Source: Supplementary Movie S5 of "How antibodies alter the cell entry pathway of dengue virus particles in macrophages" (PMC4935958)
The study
The authors compare how dengue virus particles, with or without bound antibodies, enter mouse macrophage-like P388D1 cells. They use virus tracking, inhibitors, mutant proteins and live imaging of actin.

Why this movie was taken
It covers the first minutes after DiD-labelled, antibody-coated, UV-inactivated virus was added to living P388D1 cells at 37 °C. It belongs with a movie of the same cells at later times and a separate mock-treated control movie. Green is eYFP-actin, made by the cells after electroporation; red is DiD, a lipid dye in the viral membrane. The main text says the virus is the standard preparation, the supplement says immature (prM-containing) virus, so the type is unsure. Single panel, one focal plane, spinning disk confocal, 63x objective. The stated interval is 4.5 s per frame; 26 frames would then span about 2 min, but the text says the first 4.5 min, so exact timing is unsure. No clock or scale bar.

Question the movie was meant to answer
What do the cell outline and actin do in the first minutes after antibody-coated virus is added, and where are the virus particles relative to the cells?

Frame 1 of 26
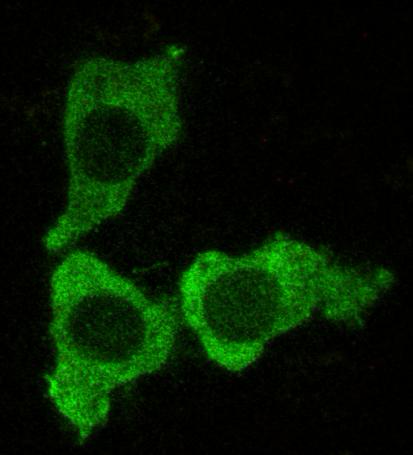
These are three mouse macrophage-like P388D1 cells that have just been given antibody-coated dengue virus. Macrophages carry Fcγ receptors that bind the tails of antibodies. In other work, clustering these receptors triggers Src-family kinases and Syk, then Rac1 and Cdc42, and the resulting actin assembly pushes pseudopods out around the target (PMC12872395). Antibody can thereby give dengue a second way in, the basis of antibody-dependent enhancement. Because the virus is UV-inactivated, the movie probes binding, entry and the cell's response rather than replication.

At the start the cells are already spread and polarised, with eYFP-actin filling the cytoplasm and largely sparse in the round nuclei. Much of this diffuse signal is probably unpolymerised actin, plus filaments too fine to resolve, since no stress fibres stand out. Actin is locally denser at a few protrusion tips, and one cell extends a thin, ragged lamella away from its neighbours. A fine actin-containing strand between the two lower cells may be a filopodium or retraction fibre. Some protrusive activity therefore precedes any visible virus contact.

Only a few faint DiD specks appear, and none stands clearly above noise or is convincingly attached to a cell. The faint DiD-channel signal that follows the cell bodies looks like leakage from the actin channel, and virus outside this focal plane would be missed.

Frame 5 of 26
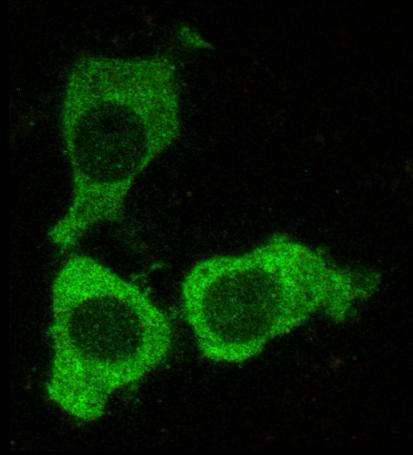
The macrophages are remodelling their edges while their cell bodies and nuclei stay put, as expected when small actin networks assemble and disassemble within seconds. The lower-left cell loses its pointed spikes and rounds off at that end, mostly by the third frame. Its neighbour's lamella shortens and narrows, probably because filament disassembly and rearward flow outpace new assembly at the tip.

The upper cell's dense corner tip fades, then a pointed actin-containing patch appears just beyond it. This patch is more likely a ruffle or protrusion joined to a cell outside the focal plane than a shed fragment. Slight focus drift could also contribute to the lost tips. The strand between the lower cells bends and becomes beaded, and short projections appear beside it.

DiD specks remain faint and do not persist at any cell edge, so no actin change can yet be tied to bound virus; ordinary macrophage ruffling would look the same.

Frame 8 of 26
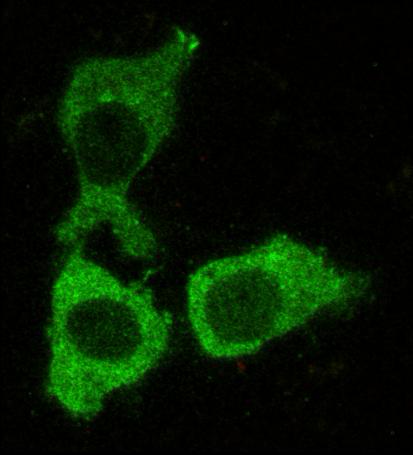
The upper macrophage is now extending at both ends while its middle narrows, and its right-hand neighbour keeps drawing in its lamella. At the upper cell's lower end, a faint haze becomes a beaded strand, then thickens into a blunt second arm, leaving a cell-free gap between the two arms. Arp2/3-driven branched actin probably pushes this membrane out. Growth over so few frames would be fast, though, and the initial haze suggests that part of the arm was already there and moved or drifted into focus. Above the arms the cell has tightened to a waist about a sixth narrower than at the start, perhaps from contraction or from cytoplasm moving into the protrusions.

At the opposite corner, cytoplasm now visibly joins the isolated patch to the cell, supporting the earlier reading of an attached protrusion. Its tip concentrates actin into bright ridges, probably ruffle folds or dense filament bundles. The lower-left cell keeps a small knob facing its neighbour and draws up a point beneath the upper cell's older arm.

DiD specks appear briefly on the upper cell's older arm, on the right-hand cell's lower inner corner and just below that cell, but none stays put. Binding is possible but unproven, and the new protrusions have no visible virus at their tips.

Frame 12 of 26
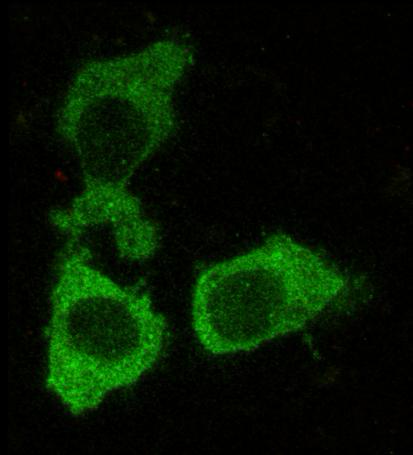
The upper macrophage is dismantling one actin-rich tip while reshaping its lower arms. Its corner keeps dense ridges through frame 9, then they dim and the narrow process becomes a broad, blunt lobe, probably as the ruffle folds back or its filaments depolymerise, though a focus change could also dim it. The newer lower arm swells into a rounded knob that from frame 10 has a small actin-poor centre: perhaps a vesicle, a ruffle cup or simply a fold. No DiD marks it, so it cannot be called virus uptake.

The right-hand cell's lamella has thinned to a faint haze, while a slender actin strand becomes clearer beneath the cell and is beaded by frame 12. It could be a growing filopodium or a retraction fibre left by the withdrawing edge.

Brighter DiD particles now pass through, first beyond the upper cell's corner and finally beside its waist. Their large jumps suggest unbound virus or small aggregates, with no local actin response.

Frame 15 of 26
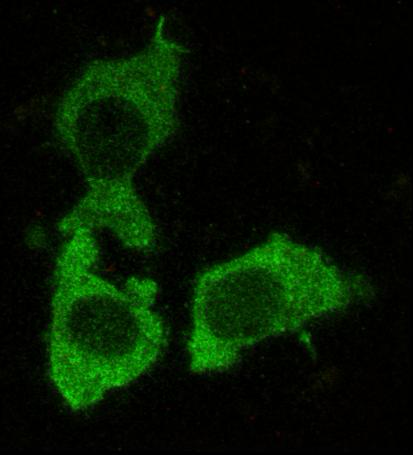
All three macrophages now push out new protrusions, so edge activity has spread across the group. The lower-left cell sends a process into its upper neighbour's older arm, where their edges meet or overlap, and grows a lobed knob on its inner flank. The right-hand cell builds a broad lobe at its lower corner, on the side away from its withdrawn lamella. These protrusions begin hazy or ragged and fill within two or three frames, probably as Arp2/3-driven sheets advance and thicken with cytoplasm. Pressure-driven blebs or entry into focus are alternatives, though the steady outlines of the upper and lower-left nuclei argue against a large whole-field focus shift.

The upper cell's corner restarts: a small tuft becomes two thin, actin-dense spikes, either filopodia or ruffle folds seen edge-on. A round knob on the outer side of its older arm brightens in frame 13 and shrinks by 15, perhaps a bleb. The newer arm's actin-poor centre disappears by frame 13, favouring a transient fold or cup over a lasting vesicle, and the arm itself shortens by frame 15.

A faint DiD speck overlay the right-hand cell's lobe-forming corner in frame 6, but only in that frame and seven frames before the lobe began. A DiD particle beyond the upper cell's corner in frame 14 is gone by 15, and a faint smear appears between that cell's newer arm and the lower-left cell. None shows stable binding, so virus-triggered protrusion remains unproven.

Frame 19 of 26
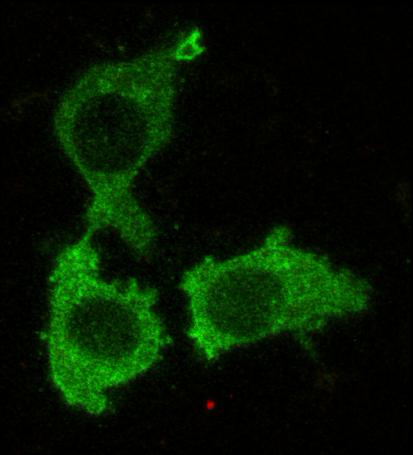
The macrophages are shifting from a few broad protrusions to many small ones, while the upper cell gathers actin into a ring. Its corner spikes bend beside a faint rounded sheet in frame 16, shorten, then give way to a bright patch that becomes a closed, actin-lined loop by frame 19. A curling ruffle or macropinocytic cup could produce this shape, but no clear DiD lies inside and one plane cannot show whether it seals.

The upper cell's older arm thins to a tether still touching its lower-left neighbour, so their contact persists as the arm withdraws. The right-hand cell's lower lobe shrinks to a point, but a patch beside its upper inner corner fills into a new lobe and its receding lamella refills, so that retraction was reversible. Knobs now fringe both lower cells, probably from local actin bursts or blebbing; slight focus drift could contribute.

A bright DiD particle, perhaps an aggregate and nearly as bright as the one in frame 9, appears in frame 19 in cell-free space below the right-hand cell, about half a nuclear diameter from its edge. The remodelling preceding it needs no visible contact with that particle.

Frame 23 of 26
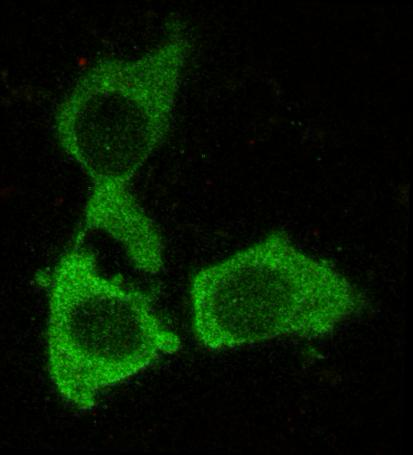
The macrophages now smooth most of their fringe while a few protrusions enlarge. The right-hand cell loses its knobs and becomes angular by frame 22, with a brighter rim facing its neighbour, probably denser cortical actin, while its nucleus shifts slightly away from that neighbour. The lower-left cell instead expands one knob into a rounded bulb on a narrow neck, and from frame 22 a second round knob comes up on its opposite flank. Those shapes favour pressure-driven blebs over lamellipodia, though Arp2/3-driven growth is possible.

The upper cell's actin loop opens in frame 20, shrinks in 21 and leaves a broad lobe, favouring a collapsing ruffle or unsealed cup over a retained vesicle, although closure outside this plane is possible. Its newer lower arm lengthens and the older tether persists.

A bright DiD particle stays near this cell's outer shoulder through frames 21–23, the first to linger beside a cell. It starts just off the edge, abuts it in frame 22, then ends dimmer and just off it again, moving about an eighth of a nuclear diameter per frame. Other bright particles vanish or jump much farther, so this one may be briefly and loosely tethered, though slow drift nearby would look similar. No cup or actin patch forms beside it, and uptake is not shown.

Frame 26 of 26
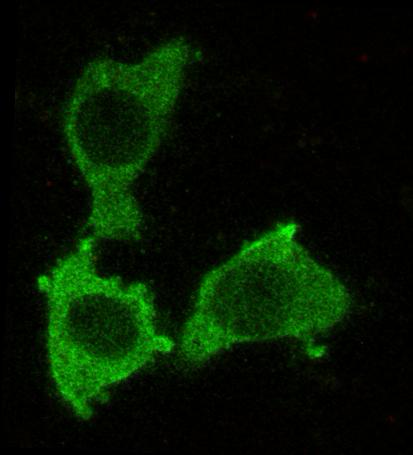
The macrophages keep redistributing protrusive activity to the end. The right-hand cell pushes its lower inner corner toward its neighbour's bulb in frame 25 and broadens it in 26, probably by Arp2/3-driven spreading. Its upper corner sharpens while actin brightens there and along the adjoining edge, suggesting a ruffle or denser cortical filaments. The tiny actin-poor spots in the new lobe hold no visible DiD. Beneath this cell, the strand visibly joins the body and curls into a knob.

The upper cell's newer arm abruptly shortens to a stub between frames 24 and 25, probably by contraction, though movement out of focus could contribute. The lower-left cell's inner bulb narrows, consistent with a retracting bleb, while the knob on its outer flank becomes brighter than the cytoplasm, as expected if actin gathers there, and small knobs return nearby.

The DiD particle that lingered at the upper cell's shoulder is gone by frame 24, so any tether was brief. Another appears between the lower cells only in that frame, away from the later lobe. The movie therefore shows continual actin remodelling but no demonstrable uptake. The separate mock-treated cell also carries an actin-rich knob and slowly lengthens a process without virus, though its outline changes only about half as much over ten frames. With one mock cell to compare, a virus effect remains open.

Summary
Macrophages probe their surroundings by building and dismantling actin networks at the cell edge, and they ruffle even when unstimulated (PMC4823870). In other work, antibody-coated particles clustering Fcγ receptors add Rac1- and Cdc42-driven assembly (PMC12872395). Here three P388D1 cells remodel continuously while their bodies move little: relative to the lower-left nucleus, the other two each shift by about a fifth of a nuclear diameter. Times assume 4.5 s per frame; a 4.5 min movie would make them about 2.4 times longer.

Edges are already protrusive at frame 1 (0 s). By frame 8 (about 32 s) the upper cell has a narrower waist, a second lower arm and an actin-rich corner, while the right-hand cell's lamella has retracted. By frame 15 (about 63 s) all three cells have new protrusions. By frame 19 (about 81 s) knobs fringe both lower cells and the upper cell's corner forms an actin-lined loop, which soon opens and collapses. By frame 26 (about 113 s) the newer arm is a stub, while the right-hand cell has sent a lobe toward its lower-left neighbour. Bright DiD particles pass from frame 8 or 9 on, but none is seen entering a cell.

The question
The movie answers partly. It clearly shows that cell outlines change within frames and that actin concentrates transiently in tips, spikes, knobs and a loop (frames 8, 15, 19 and 26), without visible stress fibres. Virus location is less clear: convincing DiD particles lie mostly in cell-free space (frames 9, 14, 19 and 24). One lingers near the upper cell's shoulder in frames 21–23, abutting the edge in 22, and is gone by 24, so stable binding is unproven and uptake is not shown. Protrusions begin before any clear particle contact. The nearest coincidence, a faint speck on the right-hand cell's corner in frame 6 and a lobe there from frame 13, is too brief and too separated to imply cause. Virus outside this plane could be missed.

The companion movies help. The authors label this movie as before extensive ruffling. The later movie, with the same three-cell arrangement, shows large curved actin sheets standing beyond the cell bodies, about ten times as many bright DiD particles per frame (5.6 against 0.5 in 26 frames each) and some held in place for up to ten frames. Stable particles are therefore detectable by this imaging, and their near absence here fits virus only beginning to arrive. The mock-treated cell also carries an actin-rich knob and slowly extends a process, but its outline changes about half as much over ten frames (15% of cell area against 28%). With a single, larger mock cell, this cannot show whether virus drives the early remodelling.

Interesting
The upper cell's corner repeatedly concentrates actin: ridges (frame 8), spikes (15), then a loop (19). It may be a lasting ruffling or macropinocytic site. Recurrence is fairly certain, function is not. Fluid dextran, a membrane marker and z-stacks, with and without virus, would test for sealed cups.

The right-hand cell loses its outer lamella, later refills it, and finally extends its lower inner corner toward its neighbour (frames 1, 8, 19 and 26), even as its nucleus shifts the other way. This could be a polarity change guided by contact, or chance exploration. The shape change is clear, the cause a guess. Rac and PIP3 sensors in paired versus isolated cells, over longer movies, would help.

The lower-left cell's narrow-necked bulb grows and then narrows (frames 20–26), and a second one brightens on its opposite flank, suggesting blebbing alongside actin-driven protrusion. Confidence is moderate, because focus drift could alter the outline and the mock cell carries a similar, long-lived knob. A membrane marker should show whether membrane expands before actin arrives; blebbistatin (light-stable form) and the Arp2/3 inhibitor CK-666 would separate the mechanisms.

